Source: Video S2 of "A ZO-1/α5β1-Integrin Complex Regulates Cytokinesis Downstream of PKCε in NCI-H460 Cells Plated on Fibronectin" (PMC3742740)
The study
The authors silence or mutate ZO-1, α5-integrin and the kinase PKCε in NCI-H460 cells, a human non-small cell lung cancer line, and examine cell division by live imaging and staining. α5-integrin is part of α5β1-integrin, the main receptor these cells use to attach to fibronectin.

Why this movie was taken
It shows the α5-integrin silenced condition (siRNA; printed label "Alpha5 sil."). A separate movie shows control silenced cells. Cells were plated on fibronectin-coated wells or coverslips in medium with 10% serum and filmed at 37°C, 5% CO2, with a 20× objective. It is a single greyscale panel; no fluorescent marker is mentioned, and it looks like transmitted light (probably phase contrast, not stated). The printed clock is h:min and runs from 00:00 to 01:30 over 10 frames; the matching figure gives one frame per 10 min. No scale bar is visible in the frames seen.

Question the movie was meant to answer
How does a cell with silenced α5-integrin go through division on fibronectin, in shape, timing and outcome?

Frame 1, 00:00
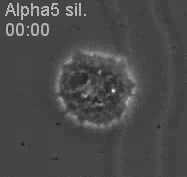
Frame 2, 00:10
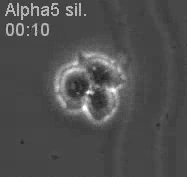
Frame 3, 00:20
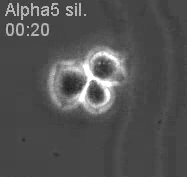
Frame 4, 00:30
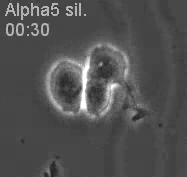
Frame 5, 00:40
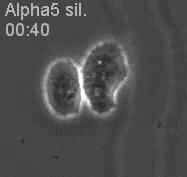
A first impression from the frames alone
The cell furrows from three sides almost together, giving three unequal lobes. Seen: a single near-circular cell at 00:00 has three clefts at 00:10 and three rounded, unequal lobes behind a three-armed boundary at 00:20. Known: three furrows usually reflect a tripolar spindle, from extra centrosomes or a split pole. Inference: weak α5-dependent anchorage might reduce clustering of surplus poles, but one cell in a cancer line cannot show cause. The result also shows that strong furrow ingression can occur in a cell treated with α5 siRNA.

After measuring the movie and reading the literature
Integrin-depleted cell pinches three ways, then rejoins
One lung cancer cell (1 of 1 filmed) treated to lower its fibronectin receptor pinched from three sides into three unequal lobes within 20 minutes, and two of the lobes then merged again; the source paper already reports this as tripolar furrowing.

The test that would settle the spindle, labelled poles and chromosomes in many cells, cannot be run here: this is one unlabelled cell. What is seen is three-way furrowing in 1 of 1 α5-silenced division, and the authors already report it.

At 00:00 the cell has a smooth outline. With no lobe number imposed, the outline has exactly three indentations at 00:10 (6-9 px deep) and at 00:20 (5-9 px), while a control cell shows only a two-way pinch. Three dark cores appear at 00:10 in all nine settings; both control cells in Video S3 show two. Against this, the core count at 00:20 varies from two to four with smoothing, so that frame rests on its outline and on the three bright boundaries (0.95-1.00). At 00:20 the lobes measure about 1108, 692 and 542 px. The arms are unequal at 00:10, so 'almost together' means only within ten minutes.

At 00:30 one boundary falls to 0.39 while the others stay near 0.9-1.0: two lobes have rejoined, and two bodies remain at the end. Furrows ingressed strongly as seen from above; closure at the cell base cannot be judged.

A multipolar spindle with one regressing arm is the best explanation (about 75%, inference). A bipolar spindle with a bleb or misplaced furrow is the main rival (about 20%); the paper's α5 PPAA-rescue cells show two DNA masses with lopsided constriction. The mother is 1.5 times the size of one control, which would fit an earlier failed division, but it is one cell against one.

Cause is untested. The other movies contain 0 of 5 three-way divisions, three of them controls; 1 of 1 against 0 of 3 gives p = 0.25, and the cell was selected for display. Spontaneous division error, prior cytokinesis failure and poor pole clustering cannot be separated.

The source text describes 'tripolar or bipolar furrowing' followed by fusion, citing this video and Figure 2A. I viewed Figures 1-5 and S1; none gives a furrow count or a centrosome stain. By eye, Figure 2A's panels run ten minutes behind the movie stamps in both conditions, a minor mismatch.

Similar events are known after ILK inhibition, in confined HeLa cells that divide in three and re-fuse, and in p53-deficient tetraploid cells; integrin-linked Myo10 supports pole clustering. Beyond the source, only measurements of this one cell are left. Interest is low.

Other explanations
1. Bipolar spindle with a large bleb or misplaced furrow making the third lobe: about 20%. For: PPAA-rescue cells have two DNA masses with lopsided constriction; one arm vanishes within 10 min. Against: three indentations over two frames, a bright three-armed junction. Not excluded without DNA and tubulin labels.
2. Two overlapping cells at the start: about 3%. Against: one smooth outline at 00:00, one core in 8 of 9 settings.
3. Compression, splice or display artefact: under 2%. Against: frames differ; the cleaner printed panel shows the three lobes.
On cause, given a multipolar spindle (all inference, not separable here): (a) spontaneous multipolar division of a cancer line, about 45%; for: multipolar mitosis occurs without integrin loss (in tetraploid cells). (b) earlier cytokinesis failure from α5 silencing giving extra centrosomes, about 35%; for: larger mother (n=1) and the paper's cytokinesis phenotype. (c) weak anchorage preventing clustering of extra poles, about 20%; for: Myo10-integrin work; nothing in this movie bears on it.

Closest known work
Nearest: PMC3742740 (source; opened): same cell, same statement. Left over: only lobe sizes, the unequal start of the three arms and the figure-to-movie time shift, none of which is new biology.
PMC4049663 (opened, passages): lowering integrin-linked kinase in retinoblastoma cells raises multipolar anaphases and failed bipolar and multipolar cytokinesis. Same outcome type; different protein and cell.
PMC3382600 (opened, passages): confined HeLa cells divide into three or more daughters, some of which re-fuse. Same shape sequence; different trigger.
PMC12121739 (opened, passages): Myo10-integrin binding at retraction fibres promotes clustering of extra poles. Close to the reader's mechanism; not α5 depletion in H460.
PMC3208627 (opened, passages): p53 loss raises multipolar mitosis in tetraploid cells; integrin loss not needed.
PMC4891019 (not opened, search entry): cytokinesis regression, centrosome amplification and multipolar mitosis after chrysotile.

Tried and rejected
First watershed without a background marker leaked into the halo; areas discarded. Replaced by a halo-crest watershed, which still imposed three seeds, so a seed-free outline and core count was added: outline agrees, core count agrees at 00:10 but is unstable at 00:20. The seed-free outline leaks at 00:40 and 00:50 (5384 and 5685 px, against 4314 and 4742 px seeded), so those frames were not used. Four other movies: no three-way furrow in five divisions. Comparison with controls is not significant. Searched the source for counts, poles, centrosomes and the literature: analogues, no independent report of three-way furrows after α5 loss. DNA masses were not counted, since the grey contrast does not identify DNA.

